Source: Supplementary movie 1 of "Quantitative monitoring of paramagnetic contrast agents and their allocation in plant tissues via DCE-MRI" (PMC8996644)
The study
The authors adapt a medical MRI method, dynamic contrast-enhanced MRI, to living plants. They test it on cut barley stems (Hordeum vulgare, cultivar Barke, main seed filling stage) standing in nutrient solution, to which the contrast agent gadolinium-DTPA is added (1 mM gadolinium final).

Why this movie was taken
It is part of the monitoring of contrast agent in stem tissue over the first 5 h. One axial cross section of the stem is shown; which of the five measured slices is not stated. Grey is presumably the proton MR image taken before the agent was given, as in the paper's figure. Colour is the calculated local gadolinium-DTPA concentration (scale labelled 0.1 to 0.5 mM, blue low, red high), derived from changes in T1. The stem's inner space is air; its wall contains vascular bundles (xylem and phloem) in parenchyma. One image per 32 s, averaged over a sliding window of 16; in-plane resolution 35 µm, slice 1 mm thick. Clock printed in h and min; no scale bar.

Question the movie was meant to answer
Where in the stem cross section is contrast agent detected, if anywhere, and how does its local concentration change with time?

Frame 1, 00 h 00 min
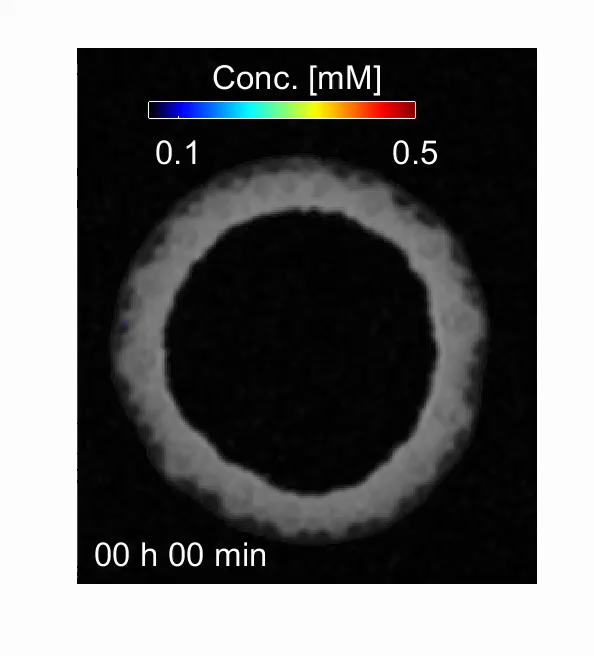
The barley stem is a hollow culm, a ring of living, water-rich tissue around an air-filled cavity that gives almost no proton signal. Most of the wall is parenchyma, which appears as the even, bright band. The rounded, slightly darker spots spaced around it are probably vascular bundles, each pairing xylem with phloem. The dim, scalloped outer rim probably contains lignified fibres and gas-containing green tissue, which hold less mobile water.

In a transpiring shoot, evaporation from leaves and ear puts the xylem water under tension and draws it up through dead, open vessels; the cut stem should pull nutrient solution directly into them. Gadolinium-DTPA is hydrophilic and, from other work, crosses intact plasma membranes poorly, so it should follow the xylem and cell-wall water. By shortening the T1 of nearby water, it reports where that solution has gone. The experiment can therefore test whether the agent stays in the bundles or leaks sideways into the parenchyma, and how fast.

At present the wall is at baseline: no bundle or parenchyma region shows agent at the mapped level. The one faint, isolated speck near the outer edge is more likely noise in the T1 fit than delivery.

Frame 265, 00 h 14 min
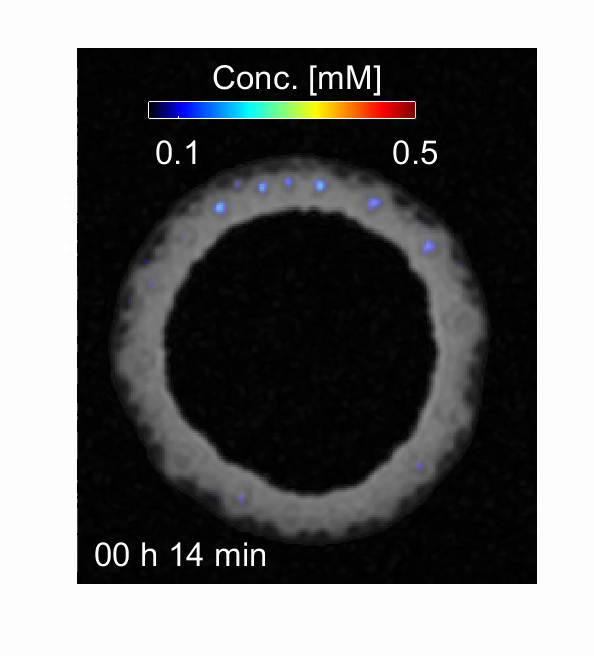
Xylem in some vascular bundles is now delivering gadolinium-DTPA to this level of the stem. Between about 8 and 10 min the agent first appears as faint points; by 14 min it marks a row of separate spots along one arc of the wall, the strongest at roughly 0.2 mM. These spots sit on the darker rounded structures seen at baseline, supporting their identification as bundles. Mass flow in vessels best explains this: diffusion up from the cut end would be far too slow, and the parenchyma between bundles stays below the mapped level.

Delivery is uneven. Bundles elsewhere are faint or unmarked, perhaps because they supply organs transpiring less, have narrower vessels, or were partly blocked by air at cutting. The rise looks gradual partly because the sliding average spans about 8.5 min, and voxels mixing vessel with neighbouring water may read below the 1 mM supply. Specks in the outer rim come and go, consistent with noise.

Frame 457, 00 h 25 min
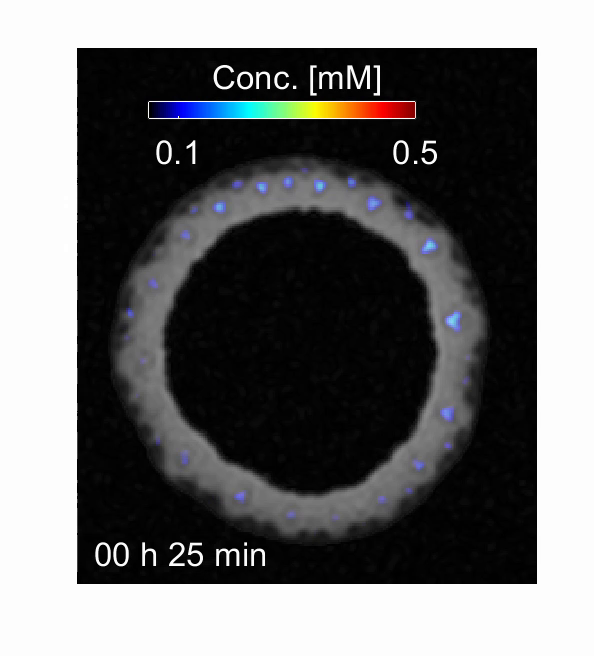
Xylem delivery has spread from one arc to bundles around the whole stem wall, so most bundles that lagged at 14 min conduct more slowly or were reached later rather than being permanently blocked. One lateral bundle first shows gadolinium-DTPA at about 18 min, then climbs to roughly 0.2 mM by 25 min, matching the early bundles. Those early bundles have mostly levelled off, perhaps because the agent has filled their vessels and each voxel averages vessel lumen with agent-free tissue.

The strongest late bundles show a three-lobed patch, which may reflect the usual grass layout of two large metaxylem vessels with protoxylem toward the cavity. Small spots nearer the outer rim, several of them between larger bundles, are probably minor peripheral bundles, so my earlier reading of rim specks as noise was too broad, although some still flicker. Parenchyma between bundles remains below the mapped level: longitudinal flow still far outpaces any sideways leakage.

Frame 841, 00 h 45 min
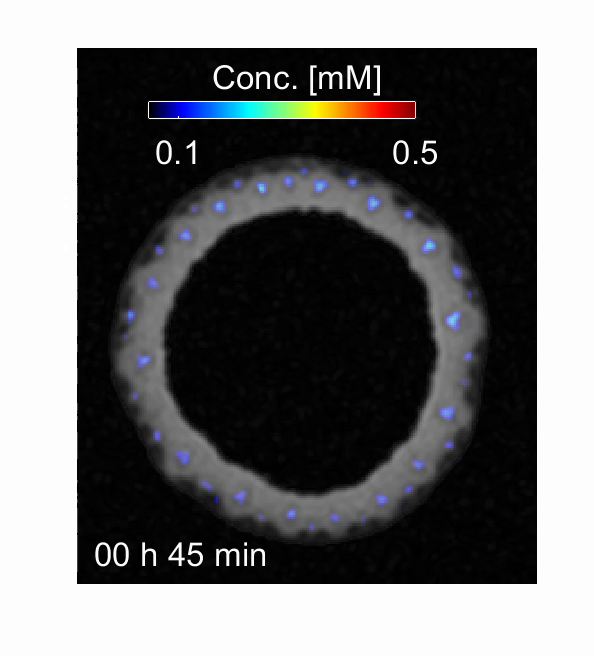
Xylem delivery is now filling in the lagging bundles and many of the small peripheral ones, so nearly the whole vascular ring carries gadolinium-DTPA. The clearest gain among the large bundles is on the side opposite the strong lateral bundle that filled by 25 min: a bundle barely above the mapped level then climbs through about 35–38 min and now reaches roughly 0.14 mM, still short of the early bundles, while most of its neighbours rise more modestly. This rise outlasts the 8.5 min averaging window, so slow flow or gradual exchange with nearby wall water is probably involved.

Small outer spots, alternating with the large bundles, now recur at fixed positions, strengthening their identification as minor bundles; the same alternation of large and small bundles is described in the grass Brachypodium (PMC8067424). Narrow vessels conduct far more slowly than wide ones, which could explain their delay, but small bundles also dilute more within a voxel and cross the threshold later.

The early bundles change little, mostly staying at 0.15–0.2 mM. No halo spreads into the parenchyma, so any sideways leakage remains below detection.

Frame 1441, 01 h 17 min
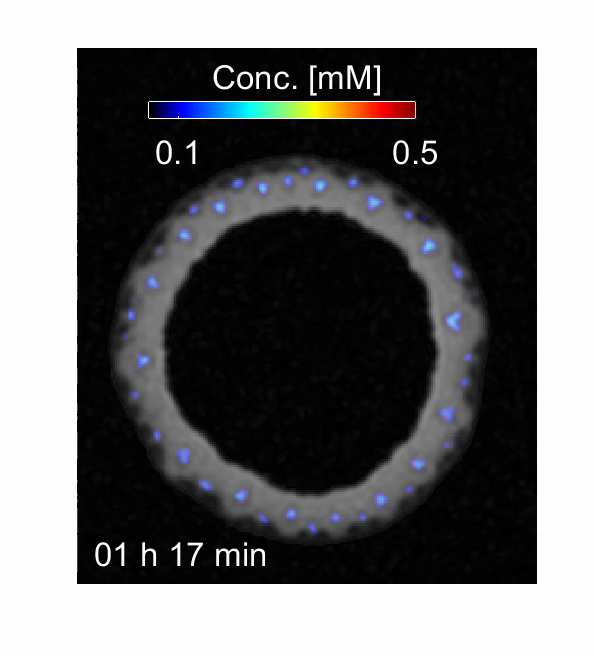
Xylem delivery is now evening out around the stem. The early bundles hold near 0.2 mM, while several laggards gain slowly, mostly after about 1 h. The large bundles of the lagging arc and one upper lateral bundle edge toward the same level, though a broad three-lobed bundle among them stays lower. Minor peripheral bundles between them, faint or intermittent at 45 min, become steadier, probably as slow flow in narrow vessels brings them above the mapped level; others still fluctuate.

A plateau under continued supply suggests that agent entering each vessel segment is balanced by agent carried upward. It does not prove that flow continues, because filled, stagnant vessels would look the same.

The patches keep their bundle-sized outlines. In free water, gadolinium-DTPA would diffuse roughly a millimetre in an hour, so the lack of a halo points to strong confinement. Lignified walls or bundle sheaths may hinder escape, but agent restricted to the thin cell-wall space of the parenchyma could also average below detection.

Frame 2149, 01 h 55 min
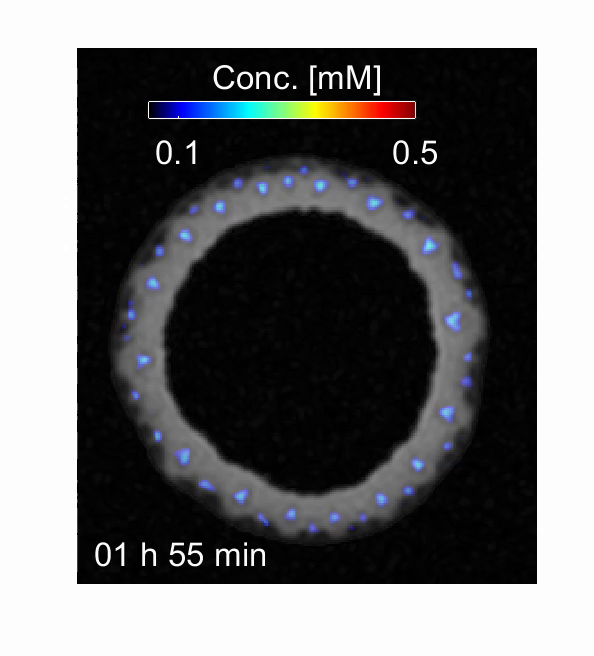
Xylem in the last large lagging bundles is nearing the common level. The broad three-lobed bundle that trailed at 1 h 17 min climbs mainly between about 1 h 30 and 1 h 42 min, from about 0.14 to 0.17 mM, and ends near 0.18 mM; a large bundle on the opposite flank gains as much, later in the interval. Agent is therefore still reaching these bundles well over an hour after first arrival. The early bundles, flat since about 20 min, also begin to creep upward, from about 0.18 to 0.20 mM on average. That is little more than their noise one by one, but they move together, so loading of the bundles is probably not finished.

Differences in speed now look larger than differences in level. A late bundle may have few conducting vessels open at the cut, or may receive agent sideways from better-supplied vessels through pits or cross-connections at nodes below, such as those known in maize nodes (PMC9228485); one slice cannot separate these.

Several minor peripheral bundles strengthen slightly, while others near threshold still flicker. The marked areas stay bundle-sized and the intervening parenchyma remains below the mapped level, so nearly two hours of supply has produced no detectable sideways spread.

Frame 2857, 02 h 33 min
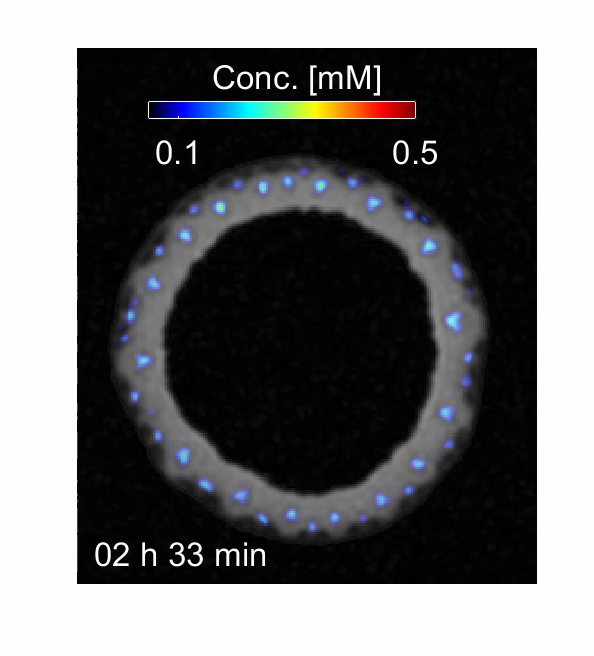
The xylem bundles have passed from first filling into a slow, shared climb. The brightest parts of the large bundles rise from about 0.19 to 0.21 mM on average, and the early arc and the neighbouring lateral bundle, which had been flat for over an hour, now gain most, from about 0.20 to 0.23 mM. One early bundle strengthens to about 0.25–0.27 mM by the end. Its level wavers, but its rise over the interval exceeds the usual flicker.

A quick fill followed by a slow rise suggests two water pools: vessel lumens, replaced by flow within minutes, and slower water in vessel walls, narrow tracheary elements and neighbouring cell walls, reached by exchange. Other causes are possible, such as slow mixing of agent in the supply solution, or water leaving the vessels sideways while agent is held back.

On the lower flank, one minor bundle between two large ones strengthens gradually from about 2 h 13 min and approaches their level. A faint point also emerges on and off from about 2 h, just inside the line of minor bundles above the three-lobed bundle. The large patches do not broaden outward, where grass phloem lies (PMC3836760), so the map gives no sign of transfer to phloem, or to parenchyma, above its detection limit.

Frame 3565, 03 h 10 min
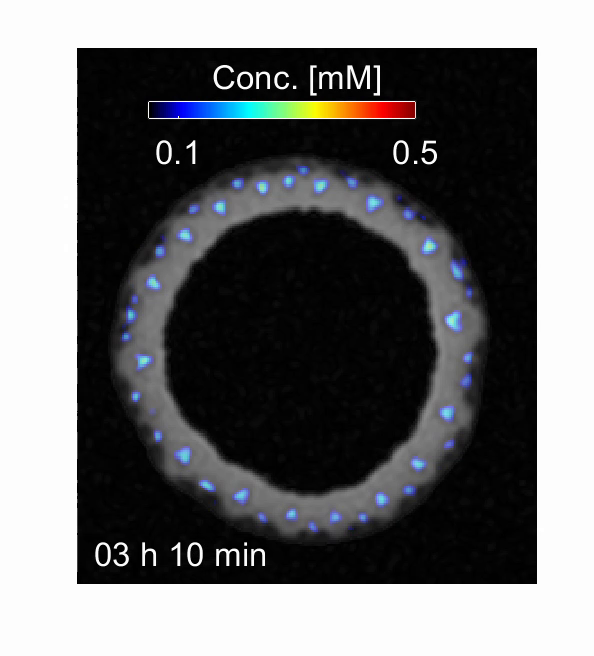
Gadolinium-DTPA keeps building up slowly in the xylem. Most of the 17 larger bundles gain, and their average rises from about 0.21 to 0.23 mM. The clearest gains are in large bundles on the flank that filled late, opposite the strong lateral bundle, which climb from about 0.21 to 0.25 mM. On the lower flank, a large bundle strengthens to about 0.21 mM by 2 h 58 min, and the minor bundle beside it also rises to about that level. The early bundle that brightened at 2 h 33 min dips a little but keeps most of its gain, near 0.25 mM.

Because bundles that filled at different times now rise together, a cause common to all of them is likelier than late arrival in a few vessels: slow exchange with wall water around each vessel, or a supply that is itself still strengthening. Several minor bundles still vary around the threshold, and brief extensions beside them do not last.

The parenchyma still shows no detectable agent. Leakage into a compartment with no outflow should add up over three hours, so the continued absence tightens the limit on sideways loss. It does not exclude a low level in the thin cell walls, where slow inward leakage could be diluted within each voxel.

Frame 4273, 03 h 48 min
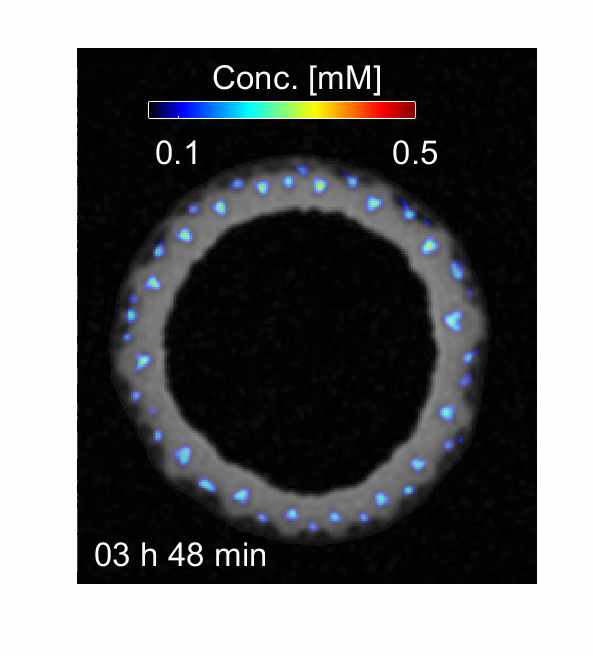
The xylem goes on gaining agent at much the same slow pace: the large bundles rise from about 0.23 to 0.25 mM on average, so they are not at steady state. The early arc leads, with one bundle climbing from about 0.25 to 0.31 mM. The late-supplied three-lobed bundle on the lower flank gains little, about 0.21 to 0.22 mM, so bundles differ in how much they take up even though most move the same way. Many minor peripheral bundles also end slightly stronger, on average about 0.16 to 0.175 mM, although singly they remain close to their flicker.

The faint point above the three-lobed bundle is now almost continuous and reaches about 0.1 mM. It is more likely a very small bundle near the detection threshold than leaked agent, because it stays isolated and does not spread.

The parenchyma remains below the mapped level after nearly four hours, so detectable gadolinium-DTPA is still confined to the bundles. The large patches gain strength without widening much, as expected if agent loads walls and small vessels inside each bundle. Continued gain shows that agent still reaches this level, but not how fast solution flows.

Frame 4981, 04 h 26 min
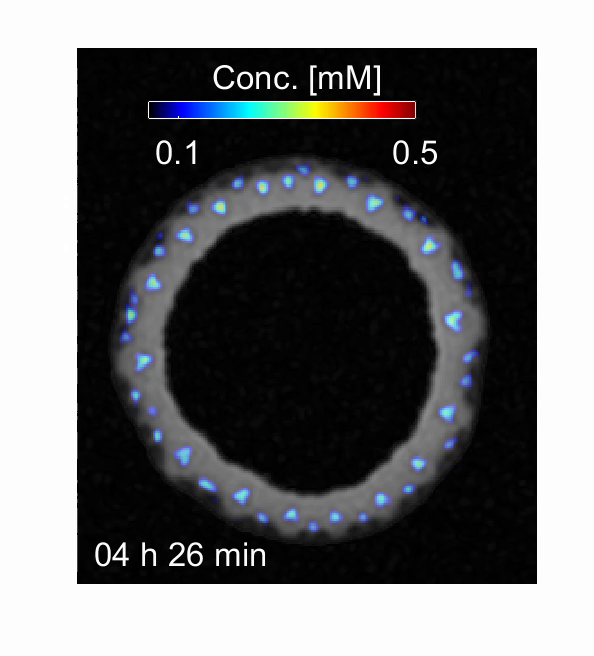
The slow rise continues in the xylem of the large bundles, from about 0.25 to 0.26 mM on average. The early arc still leads: one of its bundles climbs from about 0.27 to 0.31 mM and joins two others already above 0.3 mM. The late-filled three-lobed bundle shows no sustained gain. The minor peripheral bundles barely change on average, and their differences are mostly within their usual flicker. Brief specks beside some of them come and go in the outer rim, so they are not evidence of agent spreading outward.

The faint point above the three-lobed bundle persists at the same place and ends slightly stronger, near 0.12 mM, without spreading. This strengthens its reading as a very small bundle, though one slice cannot prove that it is continuous along the stem.

The parenchyma still carries no detectable agent. With the vessels loaded for about four hours, any sideways leakage must be slow, confined to a small wall-water volume, or carried away. Vessels that were merely filled and sealed off should hold a constant level, so the rise argues for continued supply to most bundles, by flow or by exchange with flowing neighbours.

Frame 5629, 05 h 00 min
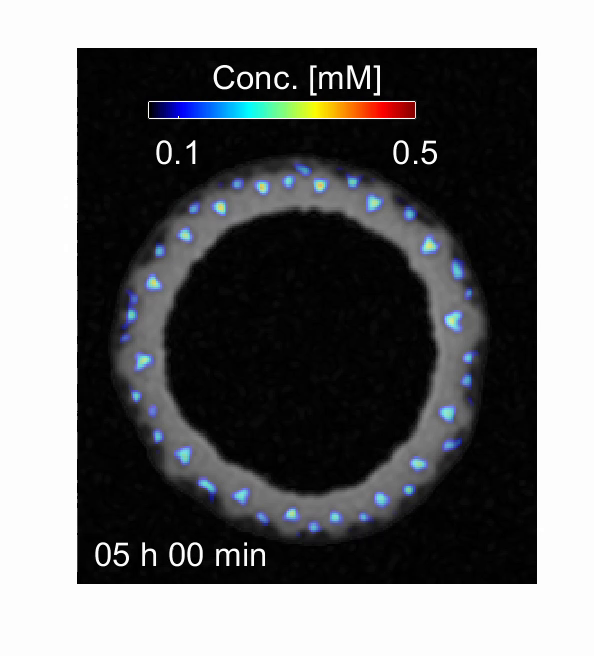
The xylem is still gaining agent when the recording ends, in late as well as early bundles. The large bundles average about 0.28 mM, up from 0.26 mM at 4 h 26 min, and the minor ones about 0.2 mM. The strongest cores belong to two near neighbours in the early arc: one peaks near 0.39 mM at about 4 h 43 min and falls back to about 0.35 mM, a fluctuation on top of the rise; the other climbs from about 0.32 to 0.37 mM.

Since 45 min the large-bundle average has roughly doubled, at a fairly even 0.03 mM per hour, with no sign of levelling. Slow equilibration with vessel walls and small wall-water spaces around the lumen could do this, as could agent held back while water leaves the vessels, or a supply that is still strengthening. Even the strongest cores stay below the 1 mM supply, as expected if voxels mix vessel with agent-free tissue.

Outward specks beside minor bundles still come and go. After five hours the parenchyma shows no detectable agent. The movie therefore maps delivery along the bundles and slow loading within them, with no measurable sideways exchange so far.

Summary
The barley stem is a hollow culm whose parenchyma wall carries vascular bundles. Solution drawn up by transpiration should enter the cut xylem vessels and carry gadolinium-DTPA through this level. The first bundles cross the mapped level at about 8–10 min and form a row along one arc by 14 min. Bundles all around the wall carry agent by 25 min, and nearly the whole ring, including many minor peripheral bundles, does by 45 min.

Loading then has two phases. Early bundles fill to about 0.18 mM within 20 min and pause for about an hour, while lagging ones catch up until about 1 h 55 min. From then on nearly all rise together. The average over the large bundles goes from about 0.15 mM at 45 min to 0.19 at 1 h 55 min, 0.25 at 3 h 48 min and 0.28 mM at 5 h, with some cores at 0.35–0.39 mM. It has not levelled off. Parenchyma between bundles shows no detectable agent in these 5 h, consistent with gadolinium-DTPA staying mainly in xylem and adjoining wall water.

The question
The movie answers clearly where agent is detected: in discrete spots at the large and minor bundles, with the wall essentially clear at 0 min and nearly every bundle marked by 45 min. Neither the parenchyma between them nor the cavity shows signal, and isolated outer-rim specks are unreliable. Local concentration rises fastest in the first 45 min, then by about 0.03 mM per hour to the end.

The confinement holds only for these 5 h. In the study's longer recording of the same stem, the bundles keep rising and the parenchyma begins to be marked at about 7 h. By nearly 15 h most of the wall is marked except its cavity-facing edge, as expected if agent leaks slowly sideways.

The kinetics are answered only partly. Averaging blurs arrival times, voxels dilute vessel contents, and agent below about 0.05 mM, the bottom of the scale, is hidden. Xylem location is inferred from bundle position, and flow itself is not measured.

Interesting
1. Bundles load unequally by sector: the early arc leads at 14 min and holds the strongest cores at 5 h. Different leaves may draw on different bundles, or cutting may have embolised some. The pattern is clear; its cause is not. Test it by removing one leaf, recutting under water and tracing bundles through several slices.

2. Concentration keeps rising for hours after vessels first fill, in early, late and minor bundles alike. Agent may equilibrate with walls and small vessels, be held back as water leaves, or arrive in a supply that is still mixing. I am confident of the rise, but not of its mechanism. Test it by sampling the solution over time, with washout in agent-free solution, and in darkness to lower transpiration.

3. Several large bundles show a three-lobed patch, clearest in one lateral bundle, where it lies on the cavity-facing side of the darker bundle outline. This fits two metaxylem vessels plus protoxylem, as in Brachypodium (PMC8067424), with little agent in outer phloem. I am moderately sure, given only a few voxels per bundle. Test it with matched histology or elemental mapping of gadolinium.

